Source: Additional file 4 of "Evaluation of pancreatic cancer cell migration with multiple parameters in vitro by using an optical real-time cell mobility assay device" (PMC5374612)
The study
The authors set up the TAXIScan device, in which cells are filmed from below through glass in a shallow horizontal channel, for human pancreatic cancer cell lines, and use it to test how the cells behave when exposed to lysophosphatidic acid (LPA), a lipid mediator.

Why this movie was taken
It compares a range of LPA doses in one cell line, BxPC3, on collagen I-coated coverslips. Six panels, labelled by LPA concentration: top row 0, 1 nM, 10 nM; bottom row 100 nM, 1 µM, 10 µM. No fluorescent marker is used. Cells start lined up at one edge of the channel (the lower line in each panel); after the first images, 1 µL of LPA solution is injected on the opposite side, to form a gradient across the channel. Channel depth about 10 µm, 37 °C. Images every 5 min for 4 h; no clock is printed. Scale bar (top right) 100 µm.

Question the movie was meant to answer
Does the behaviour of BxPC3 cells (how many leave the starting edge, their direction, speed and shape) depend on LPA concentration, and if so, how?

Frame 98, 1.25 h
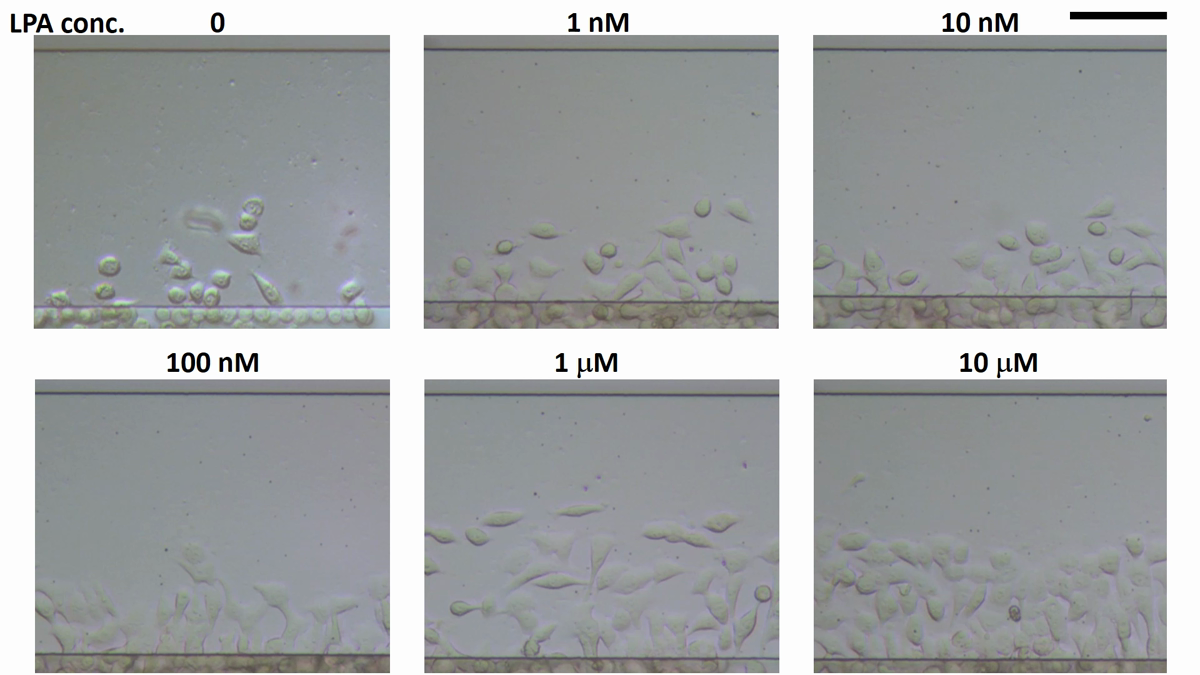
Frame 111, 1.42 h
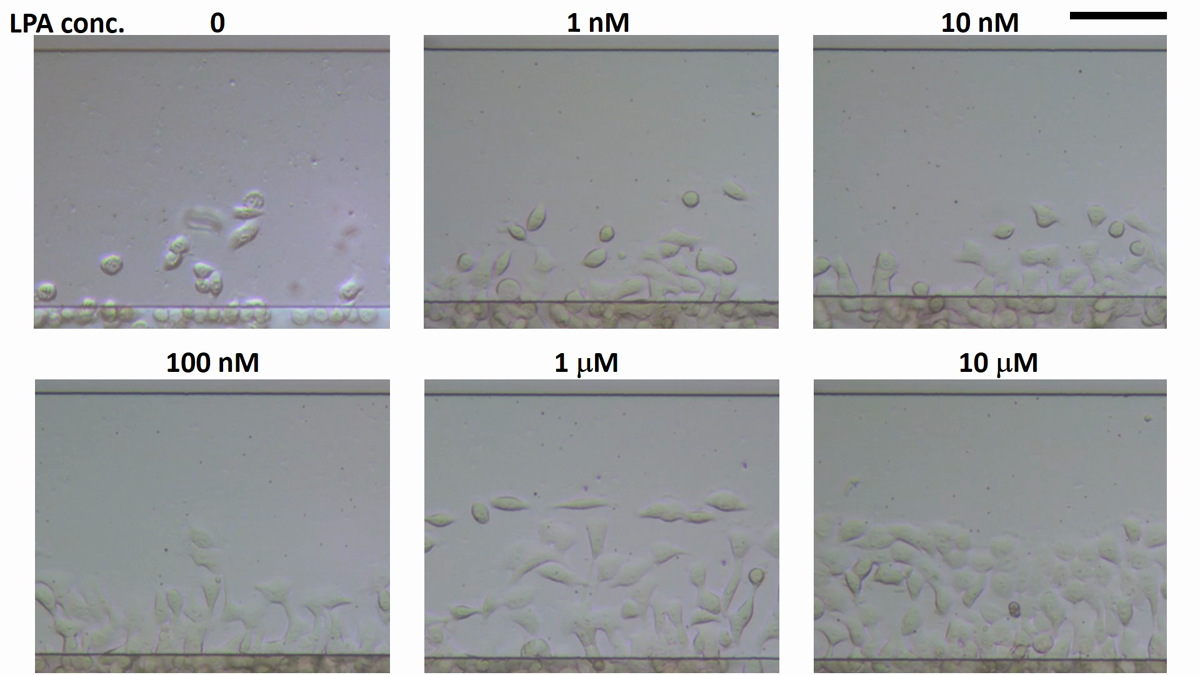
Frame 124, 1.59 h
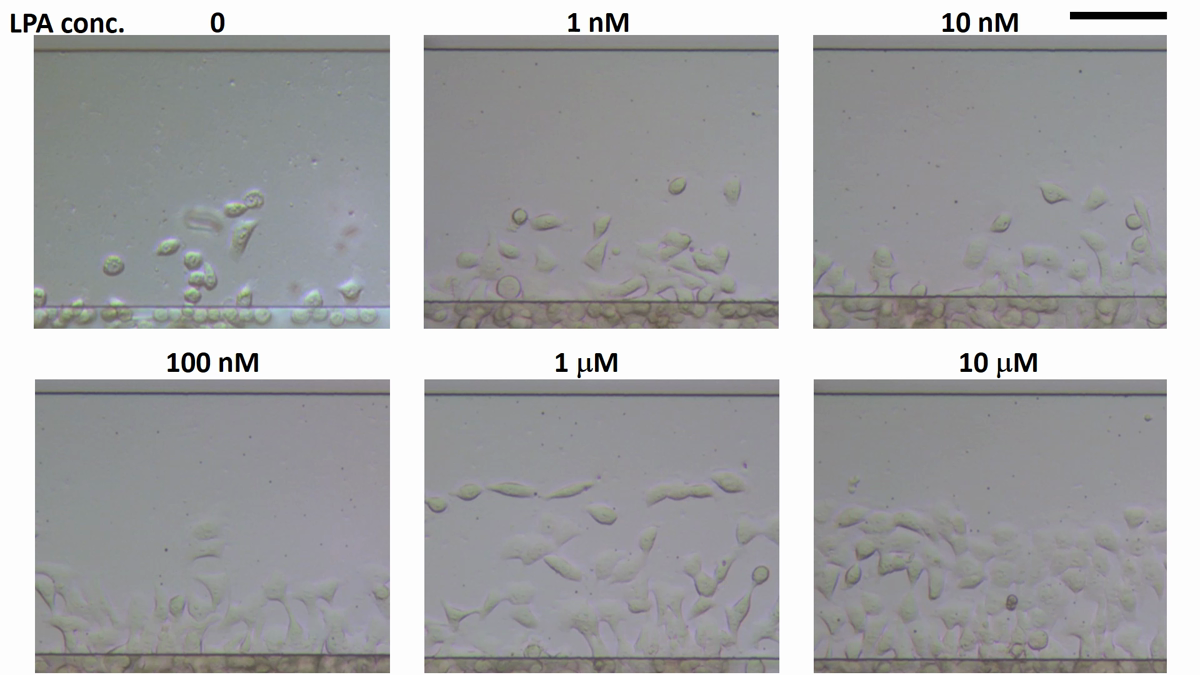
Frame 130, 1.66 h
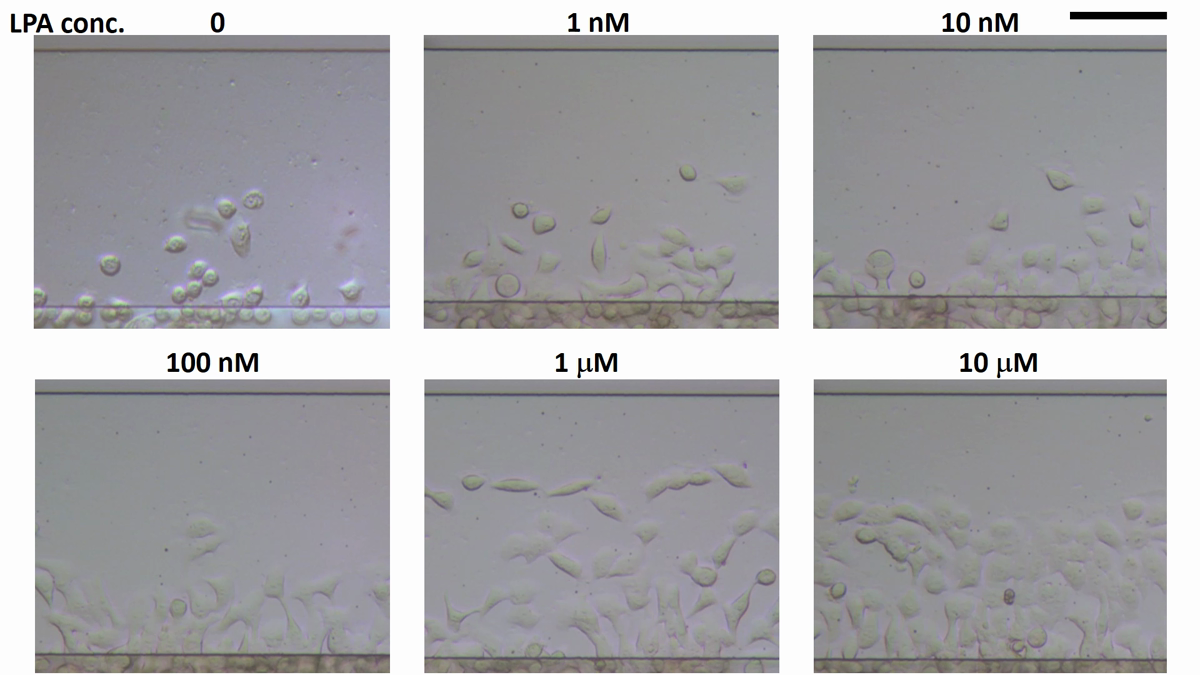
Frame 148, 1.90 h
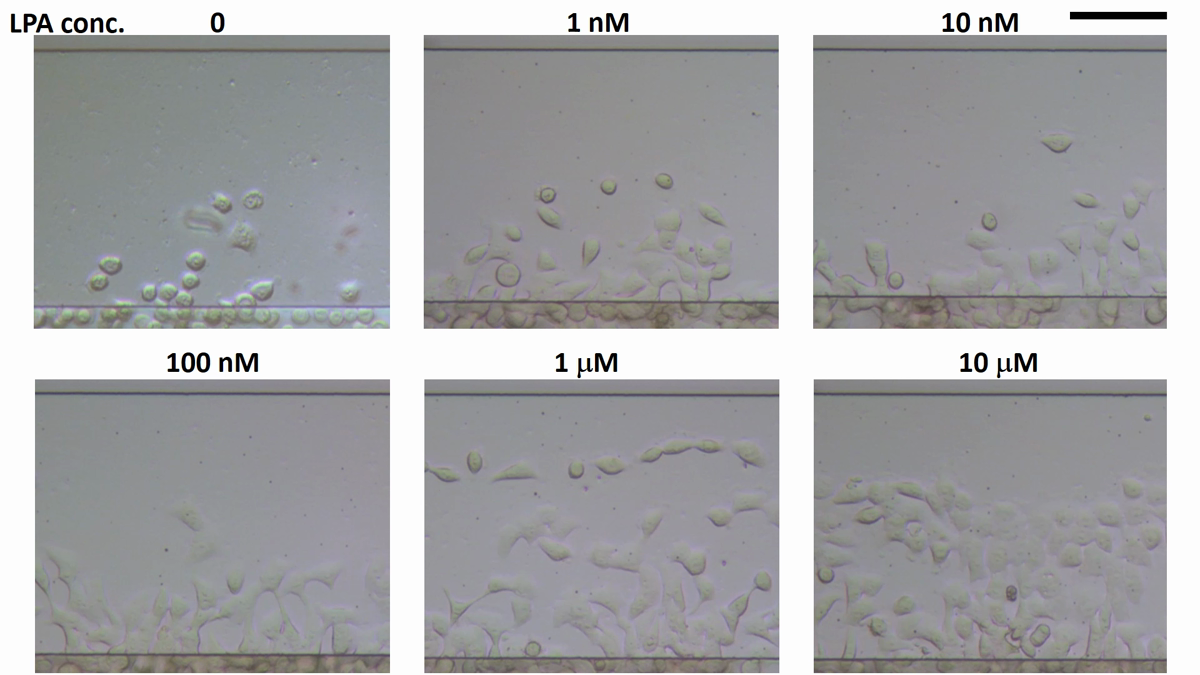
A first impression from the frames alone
The 1 µM leaders form a straight advancing line with a depleted zone behind, as a self-generated LPA gradient would produce. Seen: from about 1.14 h the foremost 1 µM cells, spread across almost the whole channel width, line up at nearly the same distance from the edge (within roughly 25-40 µm). They stay aligned to the far boundary, an open zone separates them from scattered followers, and at least one laggard catches up and then joins the line. The row breaks into separate cells without losing ground, so contacts do not hold it together. Independent cells climbing a fixed gradient should spread out with time. Known: other pancreatic cancer cells break LPA down (PMC6863394), and cells that consume an attractant can steepen its gradient at their own front and leave followers with a weak cue. Inference: BxPC3 cells may do the same at 1 µM. The stray-cell head start and similar speeds in a shared start remain alternatives.

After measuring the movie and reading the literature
Straight cancer-cell front is brief and local
In one channel, seven leading pancreatic cancer cells briefly lined up while climbing an LPA gradient, but a wider view of the same channel shows no straight front and the cells behind still climbed, more slowly, so the movie does not show that leaders use up the signal.

What cannot be tested comes first: nothing in these movies measures LPA, and the experiments that would decide the mechanism (a non-degradable agonist, phosphatase inhibition, varied density) were not done. What follows concerns only the shape and motion of the front.

In the 1 µM panel the foremost BxPC3 cells do form a strikingly straight row. Spread among seven tracked cells falls from about 14 µm at 50 min to 6 µm at 95 min, more than random pairing of displacements predicts, and a straggler joins later. But the row is tight for only about 20 min. Spread then rises to 17 µm, with a 46 µm range, as its cells round up and separate.

Another file supplies the missing context. The BxPC3 panel of Additional file 5 is the same channel, displaced sideways: dust and cells match in the overlap (r=0.96). It is not a replicate, but it widens the view to 0.53 mm. There, at 95 min, eleven foremost cells have a spread of 16 µm when the cropped seven have 6; by 115 min it is 23 µm. A neighbouring chain has fallen behind and one cell has run ahead. The paper's Fig. 2a shows a cell far ahead too.

A lasting line repeats in none of three independent responsive BxPC3 panels, nor at 10 µM; all leave the edge as tight rows and become ragged. Temporary tightening does appear in some of them and in file 5's half, which leaves room for a weak spacing effect.

The proposed mechanism predicts poorly guided cells behind the front, as in published self-generated waves (PMC4794234). Six of six tracked mid-channel followers kept climbing, and in the clean band behind the row directionality was 0.82 against 0.86 in it. They were, however, slower (1.1 against 1.7-1.9 µm/min), and cells near the start edge were both slower and less directed (0.64). These facts would fit consumption, but also crowding, slow cells being left behind, or a fading imposed gradient; the edge slowing occurs at 10 µM too, without a straight line.

The best account, inferred, is a shared start, similar speeds, three faster right-hand cells overtaking four left-hand ones, and brief end-to-end chaining, seen through a narrow crop. LPA consumption by BxPC3 is not excluded, since KPC pancreatic cancer cells do it (PMC6863394). The passages of the source paper that were read do not discuss front shape. What stays new is a brief alignment of seven cells in one channel, of little interest without a replicate.

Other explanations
1. Self-generated LPA gradient shaping this front, about 20%, untested. Decisive tests (LPA measurement, non-hydrolysable agonist, phosphatase inhibition, varied density) cannot be run on these movies. For: KPC pancreatic cells consume LPA (PMC6863394); local convergence; followers are slower than leaders (6 mid-channel followers 0.82-1.49, 7 leaders 1.01-2.24 µm/min after 95 min); cells near the start edge are less directional (0.64) and slow with time (180-220 px: 0.72, 0.43, 0.33 µm/min). Against: 6 of 6 tracked mid-channel followers keep climbing behind the front; directionality in the clean band behind is 0.82 v 0.86; similar edge slowing at 10 µM (1.22, 0.69, 0.42) without a straight line; the line does not last or extend sideways.
2. Contact or chaining alone, about 15%. For: spread rises on separation. Against: a gap divides the row at minimum spread, a lone laggard fills it later, and a joined chain in the neighbouring field lags as a unit.
3. Chance and selection of one stretch in one channel: contributes to all.
4. Drift or export artefact: excluded; dust stays fixed and two exports agree.

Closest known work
Nearest opened: PMC4794234 (passages): self-generated gradients give a directed leading wave and undirected cells behind, and breakdown also reshapes imposed gradients. Same: leaders ahead of slower cells. Differs: here mid-channel followers stay directional and no persistent wave is seen.
PMC6863394 (opened, passages): KPC pancreatic cells consume serum LPA and chemotax through LPAR1; other cells, no straight front in the passages read.
PMC4196730 (opened, passages): melanoma cells break down LPA and disperse.
PMC5665449 (abstract only): LPP3 is the enzyme in melanoma.
Left as new: only a brief local alignment of 7 BxPC3 cells, without a tested cause. One search found no BxPC3 LPA-breakdown front.

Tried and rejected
First front-envelope script contaminated by dust, discarded; the dust-masked version, checked by overlay, is used, though faint cells may still be missed. Dense optical flow gave no output, replaced by block matching with a passed shift control. File 5 was first taken as a replicate and rejected after registration. The claim in my first draft that cells behind are 'as directional and nearly as fast' was narrowed, because the middle band first contains part of the row. Side finding: file 5's 100 µm bar is 141 px where about 104 px is expected from the main movie, so the two bars disagree.

